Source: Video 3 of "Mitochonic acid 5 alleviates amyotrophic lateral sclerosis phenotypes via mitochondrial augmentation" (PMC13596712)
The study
The authors test mitochonic acid 5 (MA-5), a mitochondria-targeted compound, in models of amyotrophic lateral sclerosis (ALS): Drosophila, patient skin fibroblasts, and motor neurons differentiated from patient induced pluripotent stem cells (iPSCs).

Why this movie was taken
It belongs to the live-imaging analysis of mitochondrial movement in human motor neurons differentiated from iPSCs carrying the ALS mutation FUS H517D/H517D, with or without MA-5. Mitochondria are stained with MitoTracker Green (green) and filmed on a KEYENCE BZ-X700 microscope. Two fields play side by side; the Japanese window labels read "reference" (left) and "comparison" (right). The panels carry no treatment label: left is probably the control (DMSO in the matching SOD1 experiment) and right MA-5, but this is unsure. The MA-5 dose for this movie is not given in the main text (100 nM in the matching SOD1 experiment). 60 frames; the printed clock runs from 0 to 4 min 55 s, so about 5 s per frame. A scale bar is drawn but its length is not stated.

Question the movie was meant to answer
How do mitochondria move in FUS-mutant motor neurons, and does movement differ between untreated and MA-5-treated cells?

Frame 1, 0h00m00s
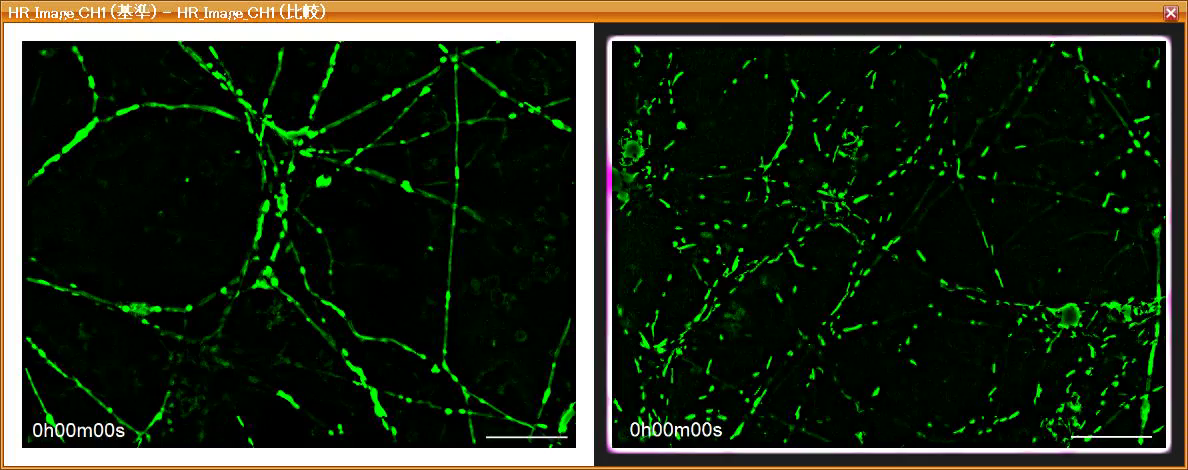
These are human motor neurons carrying FUS H517D on both alleles, and their long neurites depend on mitochondria delivered from the cell body. In neurons generally, kinesin-1 carries mitochondria outward along microtubules and dynein carries them back, both coupled through Miro and TRAK adaptors. Many mitochondria stay docked, supplying ATP and buffering calcium locally. H517D lies in FUS's nuclear localization signal. What FUS mutation does to this traffic is not settled: motor neurons from patients with other FUS mutations had fewer moving mitochondria (PMC5636840), whereas motor neurons homozygous for H517D had more of them, largely retrograde (PMC12328293). More movement is therefore not automatically healthier. MA-5 is reported to interact with mitofilin at the cristae and raise ATP production (PMC9455831), so it might change transport through the organelles or their fuel supply. MitoTracker Green mainly shows where mitochondria are and is a poor gauge of membrane potential.

The two cultures already differ. In the reference field (probably untreated), neurites converge into thick bundles, where mitochondria form long, nearly continuous stretches and bulbous clumps, with fainter stain filling the processes between them. This could mean crowding or swelling of mitochondria, or focal neurite swellings, though overlapping neurites and saturated signal could also merge neighbours. In the comparison field (probably MA-5), mitochondria are mostly separate short rods spaced along fine neurites, and they ring dark, probably nuclear, centres in a few cell bodies. Neurite density and bundling differ too, so treatment need not explain the contrast, and one frame cannot show which mitochondria are moving.

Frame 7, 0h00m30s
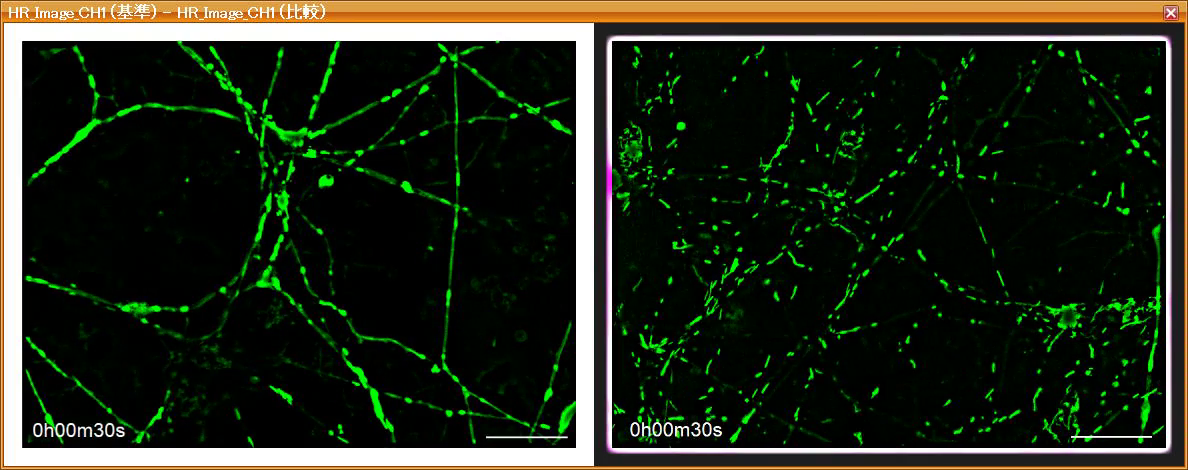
In the probably MA-5-treated neurons, a subset of mitochondria is travelling along neurites while many others stay anchored. Within the diagonal neurite bundle, rods shift lengthwise past one another and regroup between successive time points, while a branched mitochondrion and a short curved one beside the bundle barely move. Neighbours behaving so differently argues against stage drift and fits motor-driven transport, probably by kinesin and dynein on microtubules, alongside a docked pool. Cell bodies cannot be traced along these neurites, so outward and inward runs cannot be told apart, and similar rods passing within 5 s are easily confused.

In the reference neurons, the long mitochondrial stretches and large swellings mostly hold their places, with small rearrangements among beads around the central hub. Transport has not stopped there, however: on the thin neurite crossing the open area, one elongated mitochondrion slides about half its length toward a neurite crossing that itself stays fixed. Traffic is easiest to see on such isolated processes, so a low rate in the crowded, saturated bundles could be real or hidden. The upper hub swelling also shows a dim core inside a brighter rim within the first 15 s, so its mitochondria may lie around an unstained interior. The apparent mobility difference is consistent with an MA-5 effect without showing one.

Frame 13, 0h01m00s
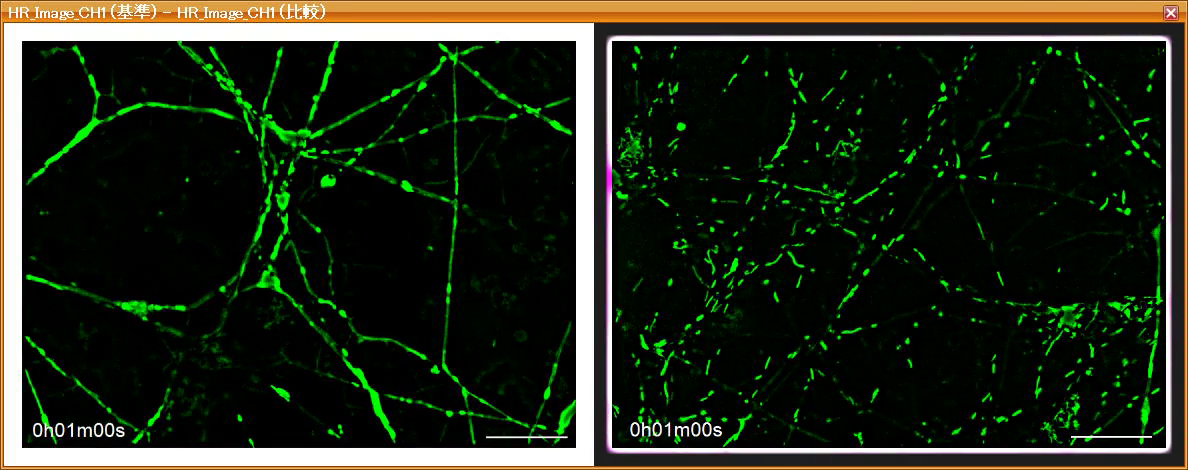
In the probably MA-5-treated neurons, one long mitochondrion leaves the diagonal bundle and travels along a side neurite. It emerges from the bundle at about 0 min 35 s and by 1 min lies clear of it, having moved roughly its own length, bending as it goes. A mitochondrion changing track at a branch and following its curve is strong evidence for motor-driven transport, probably along the side neurite's own microtubules. Within the bundle, displacements are shorter and unequal: a tight group of rods loosens over about 20 s into separate, roughly parallel rods. Fission could also add separate pieces, but no division can be followed. The branched mitochondrion and the short curved one beside the bundle hold their places, and mitochondria around the cell bodies rearrange without leaving as a group, so docked pools remain.

In the reference neurons, the main stretches persist but are not inert. Beside the upper hub swelling, the blunt end of a thick mitochondrial stretch draws out from about 0 min 30 s into a tapering piece that extends upward past the swelling by 0 min 40 s to 0 min 50 s. Organelle stretching or sliding, or a neurite coming into focus, would look alike. The mitochondrion on the thin isolated neurite slides on to the crossing and slows there. Stable accumulations therefore dominate without showing a transport block.

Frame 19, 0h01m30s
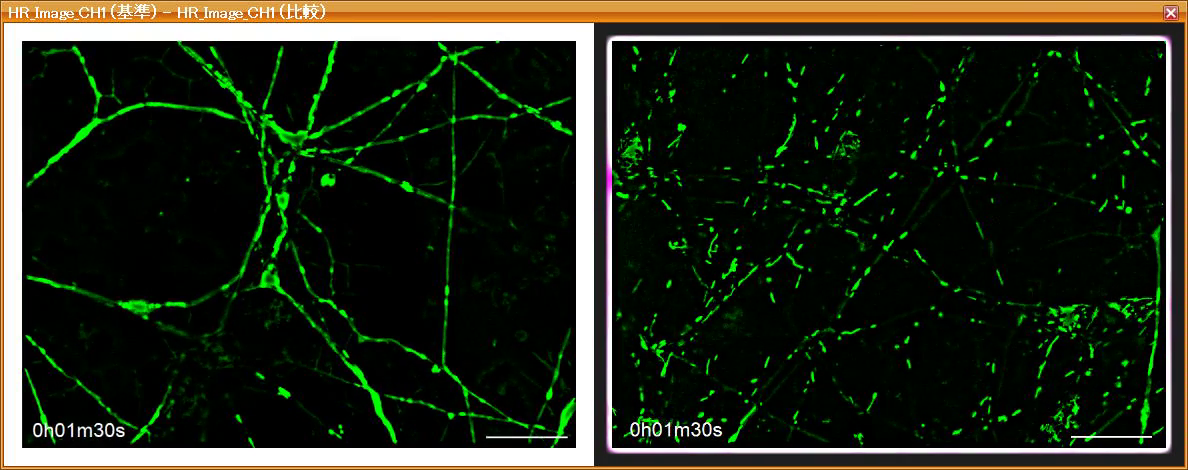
In the probably MA-5-treated neurons, the long mitochondrion on the side neurite keeps moving away from the diagonal bundle, passing close to a small ring-shaped mitochondrion that stays where it was. Its path bends with the neurite, and the neighbour's stillness shows that the organelle is moving rather than the field.

In the bundle itself, mitochondria that had loosened into roughly parallel rods become strung out lengthwise. By about 1 min 15 s they form a narrow file that partly fills the sparser stretch toward the dense junction at one end of the bundle, and this arrangement then largely persists. Motor-driven sliding along microtubules could spread the rods this way. The rods also become better aligned, so the neurites holding them may have straightened or drawn together, carrying their mitochondria passively. Some displacement I earlier put down to motors within the bundle may therefore be neurite movement. The branched mitochondrion and the short curved one beside the bundle stay put.

In the reference neurons, the thick stretches and hub swellings persist. The lower swelling, bright throughout at 1 min, now shows a dim core like the upper one. Both may therefore be shells of mitochondria around an unstained interior, seen as the focal plane cuts through them, although a real inward clearing cannot be excluded. Beads on thinner neurites shift slightly.

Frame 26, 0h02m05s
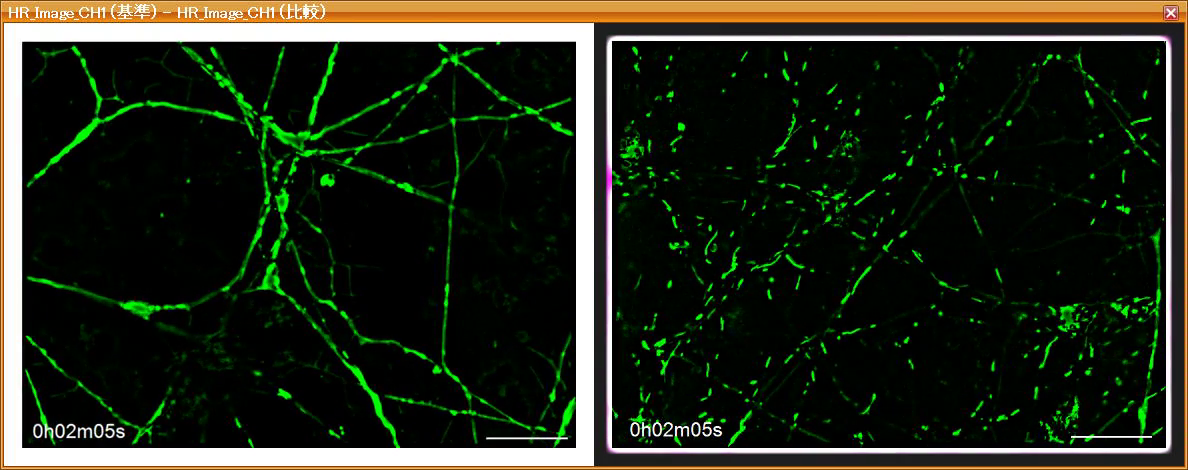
In the probably MA-5-treated neurons, the narrow file of mitochondria proves temporary. By 1 min 50 s its middle has loosened again into staggered, roughly parallel rods, while others line up end to end beside the branched mitochondrion, forming a nearly continuous stretch. Rods separating at one place and gathering a short distance away fits unequal runs and pauses on neighbouring microtubules better than one neurite simply straightening. End-to-end contact could precede fusion, but shared contents cannot be seen.

The long mitochondrion on the side neurite reaches its farthest point at about 1 min 40 s, roughly two of its own lengths from where it left the bundle, pauses, and is moving back toward the bundle by 2 min. Reversal on the same curved path fits opposing motors, kinesin and dynein, working on one cargo. On the neighbouring long neurite, rods draw together into a long mitochondrion or close train that then stays in place. The branched mitochondrion and the short curved one remain anchored.

The reference neurons retain their thick stretches and both hub swellings, each with a dim core inside a brighter rim, and beads shift only slightly. Such stable hollow-looking swellings are not passing convoys, but what fills their interior is unlabelled.

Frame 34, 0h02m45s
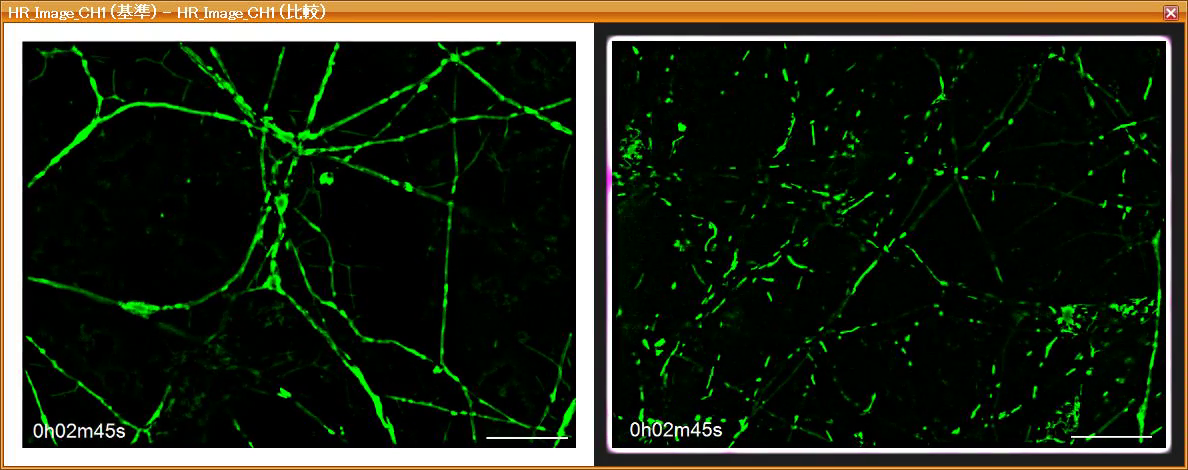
In the probably MA-5-treated neurons, mitochondria make longer directed runs as well as short shifts. One rod enters near the bundle's bend at about 2 min 15 s, reaches the upper end of the docked short curved mitochondrion at 2 min 25 s, briefly making it look hooked, and then appears to leave it and continue alongside the bundle. It is probably one organelle passing an anchored one, though identity across 5 s gaps is not certain.

The end-to-end line beside the branched mitochondrion lengthens along the bundle until about 2 min 35 s, then opens into shorter, staggered rods by 2 min 40 s. This fits organelles converging and separating better than lasting fusion, although brief fusion followed by fission cannot be excluded. Elsewhere in the bundle rods form close parallel pairs.

The long mitochondrion on the side neurite shuttles: it moves back toward the bundle by nearly its own length until 2 min 15 s, then out again, its leading end curling into a thicker hook by 2 min 45 s. The hook lies where it turns past a round, stationary mitochondrion, so it may follow a bend in the track or overlap that neighbour.

The reference neurons keep their swellings, both with dim cores, and their thick stretches, while beads shift slightly.

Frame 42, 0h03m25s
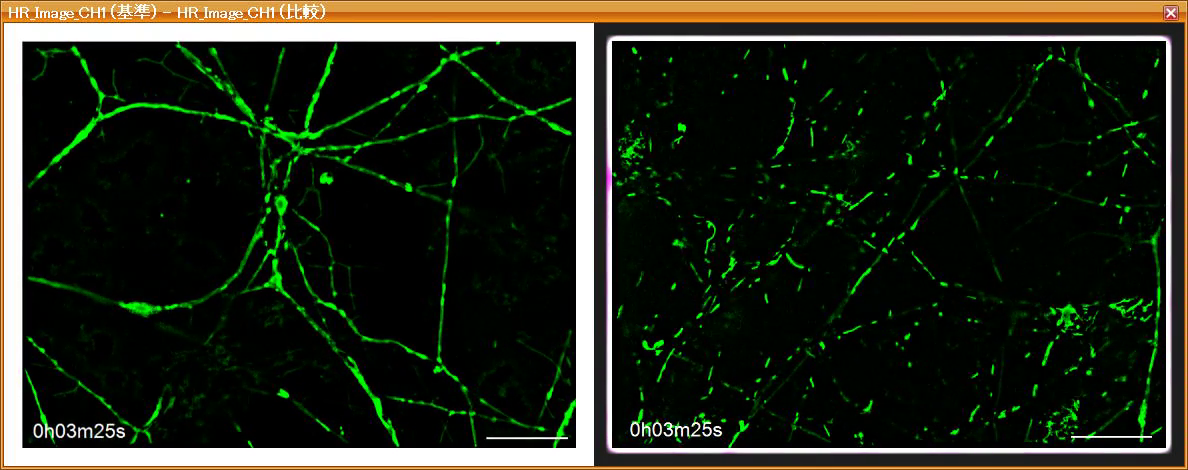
In the probably MA-5-treated neurons, mitochondria combine processive runs with pauses. The rod that had stopped near the bundle's bend sets off again at about 3 min and joins the rods in the middle of the bundle by 3 min 15 s. Since first appearing, it has probably covered about one and a half scale bars in a minute, including the pause. Around it, close parallel pairs scatter, a few rods draw together and then spread again, although neurite movement or slight defocus could contribute.

On the neighbouring long neurite, the train of mitochondria holds its place while another rod steps back and forth beside it from about 3 min. Motors of opposite polarity pulling by turns would give such hesitation, and mobility clearly differs between organelles on one neurite.

The long mitochondrion on the side neurite stays at its outer end, but gains a lower extension toward the bundle by 3 min 10 s, which is shorter again at 3 min 25 s. The extension appears within a single 5 s interval, so a second rod arriving at its tail is more likely than stretching.

In the reference neurons, the main stretches persist. The upper swelling keeps its dim core, while the lower one's core fades as the swelling looks smaller, which a slowly changing focal plane would explain.

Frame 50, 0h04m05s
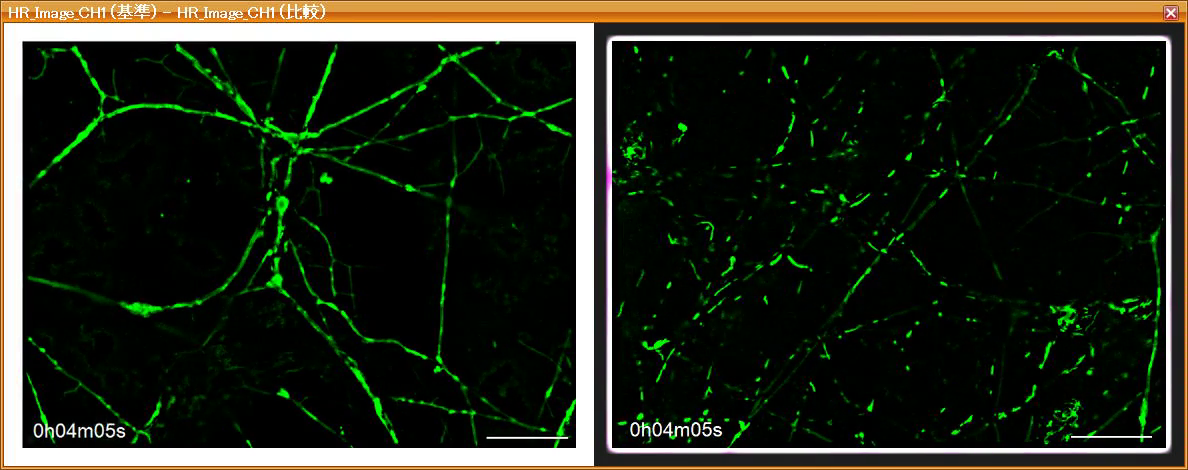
In the probably MA-5-treated neurons, separate mitochondria run in both directions along the neighbouring long neurite bundle. Between 3 min 25 s and 3 min 45 s a small one moves steadily away from the main neurite crossing, covering more than half a scale bar. The rod that had been hesitating higher up then runs the opposite way, about half a scale bar toward the crossing between 3 min 55 s and 4 min 05 s. Opposite runs on one bundle fit kinesin and dynein traffic, though which is outward is unknown. In the diagonal bundle, scattered rods realign into a looser lengthwise file by 4 min 05 s. On the side neurite, the long mitochondrion's lower extension separates at about 3 min 40 s as a distinct rod that moves back toward the bundle. The tail was therefore probably a second mitochondrion, and the long one is left curled at its outer end.

In the reference neurons, mitochondria rearrange locally. Between the hub's two lower swellings, beads just above the lower one gather into a thicker, angled piece by about 3 min 45 s. The upper swelling keeps the dim core it has had almost throughout, now starting to brighten. The strand linking the thick curved stretch to the upper hub has broken into beads and dims, probably through focus, bleaching or a shifting neurite.

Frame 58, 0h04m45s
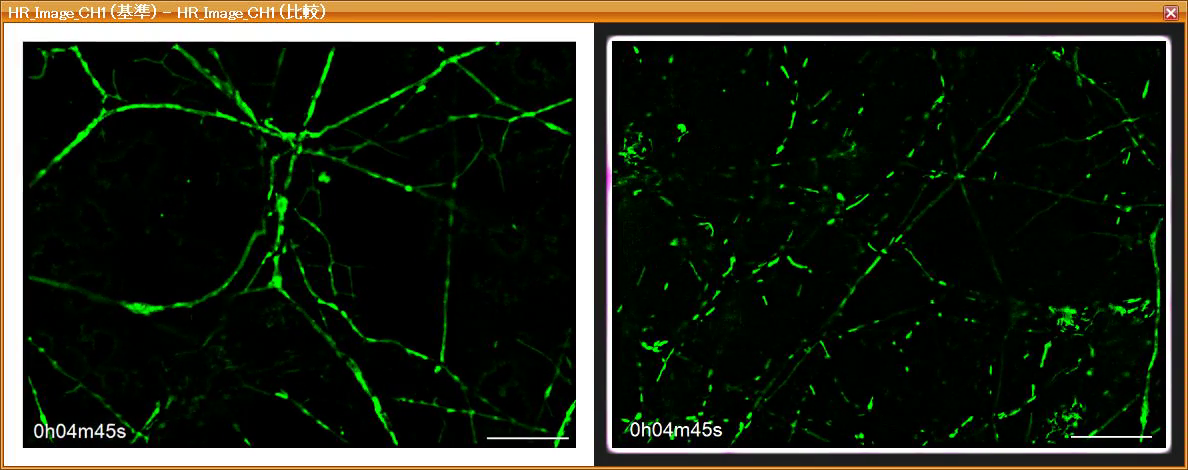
In the reference neurons, the upper hub swelling keeps its place, but its dim core brightens from about 4 min and is nearly filled by 4 min 45 s. The lower swelling went through the same sequence earlier, from solid to dim-cored and back, while looking smaller at the end. Two mitochondrial shells passing in turn through a slowly shifting focal plane would explain both, so an unstained interior such as a vacuole or small nucleus stays possible, and a true refilling by mitochondria is not needed. The thick curved bundle beside the swelling develops a sharper kink at its upper end, and stain along the adjoining thin neurite looks more continuous. The neurites themselves have therefore probably shifted or come into focus, so not every change here reflects mitochondrial transport. The main stretches persist.

In the probably MA-5-treated neurons, rods in the diagonal bundle keep redistributing along roughly parallel lines. The branched mitochondrion and the short curved one hold their sites, and the long mitochondrion on the side neurite, earlier mobile, now rests curled at its outer end. A mobile and a docked pool thus still coexist, and one organelle has passed from the first to a long pause. Without matched cultures, a treatment effect remains unproven.

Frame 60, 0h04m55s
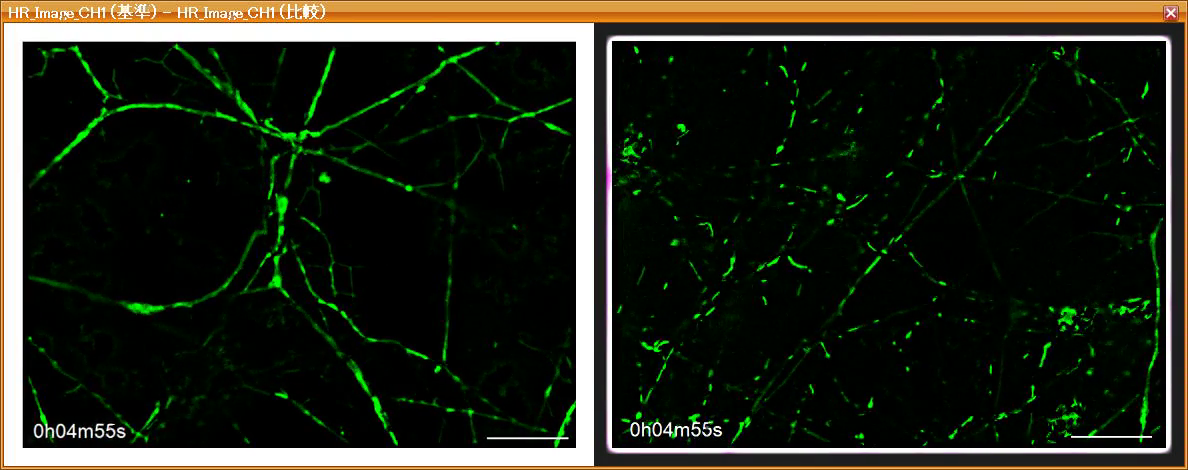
In the reference neurons, mitochondria stay almost entirely in place through the last 10 s. Both hub swellings and the beads between them hold position. The upper swelling remains filled and the curved bundle keeps its kink, so those late changes were not single-frame flicker, although a lasting tilt or focus shift still fits. The long neurite across the open area dims along its length, more likely from focus or bleaching than from mitochondria leaving.

In the probably MA-5-treated neurons, mitochondria are still being redistributed in the diagonal bundle. Stain lengthens just below its dense junction at 4 min 50 s, and by 4 min 55 s stands out farther along. One organelle may have run away from the junction, but different rods brightening would look alike at this interval. The branched mitochondrion stays docked nearby. The recording thus ends with clearer mobility in these neurons, but differences in bundling and the uncertain treatment labels prevent attributing it to MA-5.

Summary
Motor neurons depend on mitochondria reaching distant parts of their neurites. In neurons generally, kinesin and dynein move them along microtubules, while anchored mitochondria supply local ATP and buffer calcium.

In the comparison neurons (probably MA-5), both pools are visible. Rods in the diagonal bundle loosened by 1 min, formed a file by 1 min 15 s, spread by 1 min 50 s, lined up beside a branched mitochondrion until about 2 min 35 s, then separated. Some made longer runs: a long mitochondrion left the bundle at 0 min 35 s, travelled about two of its lengths along a side neurite by 1 min 40 s, reversed, and went out again. Others ran in opposite directions on a neighbouring neurite at 3 min 25 s to 4 min 05 s. A branched and a short curved mitochondrion stayed docked.

In the reference neurons (probably untreated), thick stretches and hub swellings persisted for nearly 5 min. Movement was slower: one mitochondrion on an isolated neurite slid about its own length in the first minute, and beads shifted. Both hub swellings showed dim cores, the upper almost throughout and the lower from about 1 min 10 s to 3 min 25 s. Late dimming probably reflects focus or bleaching.

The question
The movie answers this partly. FUS-mutant neurons can move mitochondria, by short shifts, processive runs, pauses and reversals beside docked organelles. Visible mobility is higher in the comparison field: after 30 s, about 96% of the brightest reference stain was still in or beside bright stain, against 88% in the comparison field.

That contrast does not establish an MA-5 benefit. Treatment labels are uncertain, bundling differs, and wide saturated bundles both hide traffic and inflate overlap. Total stain also fell by about 43% in the comparison field and 29% in the reference field, so rods fading out can resemble movement. More movement need not mean rescue either: H517D motor neurons elsewhere had more motile mitochondria than controls, largely retrograde (PMC12328293), whereas other FUS mutants had fewer (PMC5636840). One field per condition, without healthy neurons or known run direction, cannot decide.

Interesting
1. The long mitochondrion that left the bundle shuttled on a curved side neurite, went out, back and out again, then rested curled from about 4 min. Confidence is high for the movement, low for why it stopped. Faster imaging with labelled microtubules and syntaphilin, a known axonal anchor, could show whether motors switch direction and an anchor then captures it.

2. The dim cores of the reference hub swellings may mean mitochondria packed around a vacuole, a small nucleus or dense cytoskeleton. Confidence is moderate for a hollow stain pattern, since both swellings show it for minutes, and low for its content, since slow focus change probably explains when the cores appear and fill. Confocal stacks with nuclear, membrane and neurofilament markers would distinguish these.

3. Neurites themselves apparently moved: the comparison rods became better aligned by 1 min 30 s, and a reference bundle kinked by 4 min 45 s. Tension or zippering between neurites could carry mitochondria passively. Confidence is moderate for movement, low for mechanism. A membrane marker would separate neurite motion from transport, and acute myosin II inhibition would test contractility.

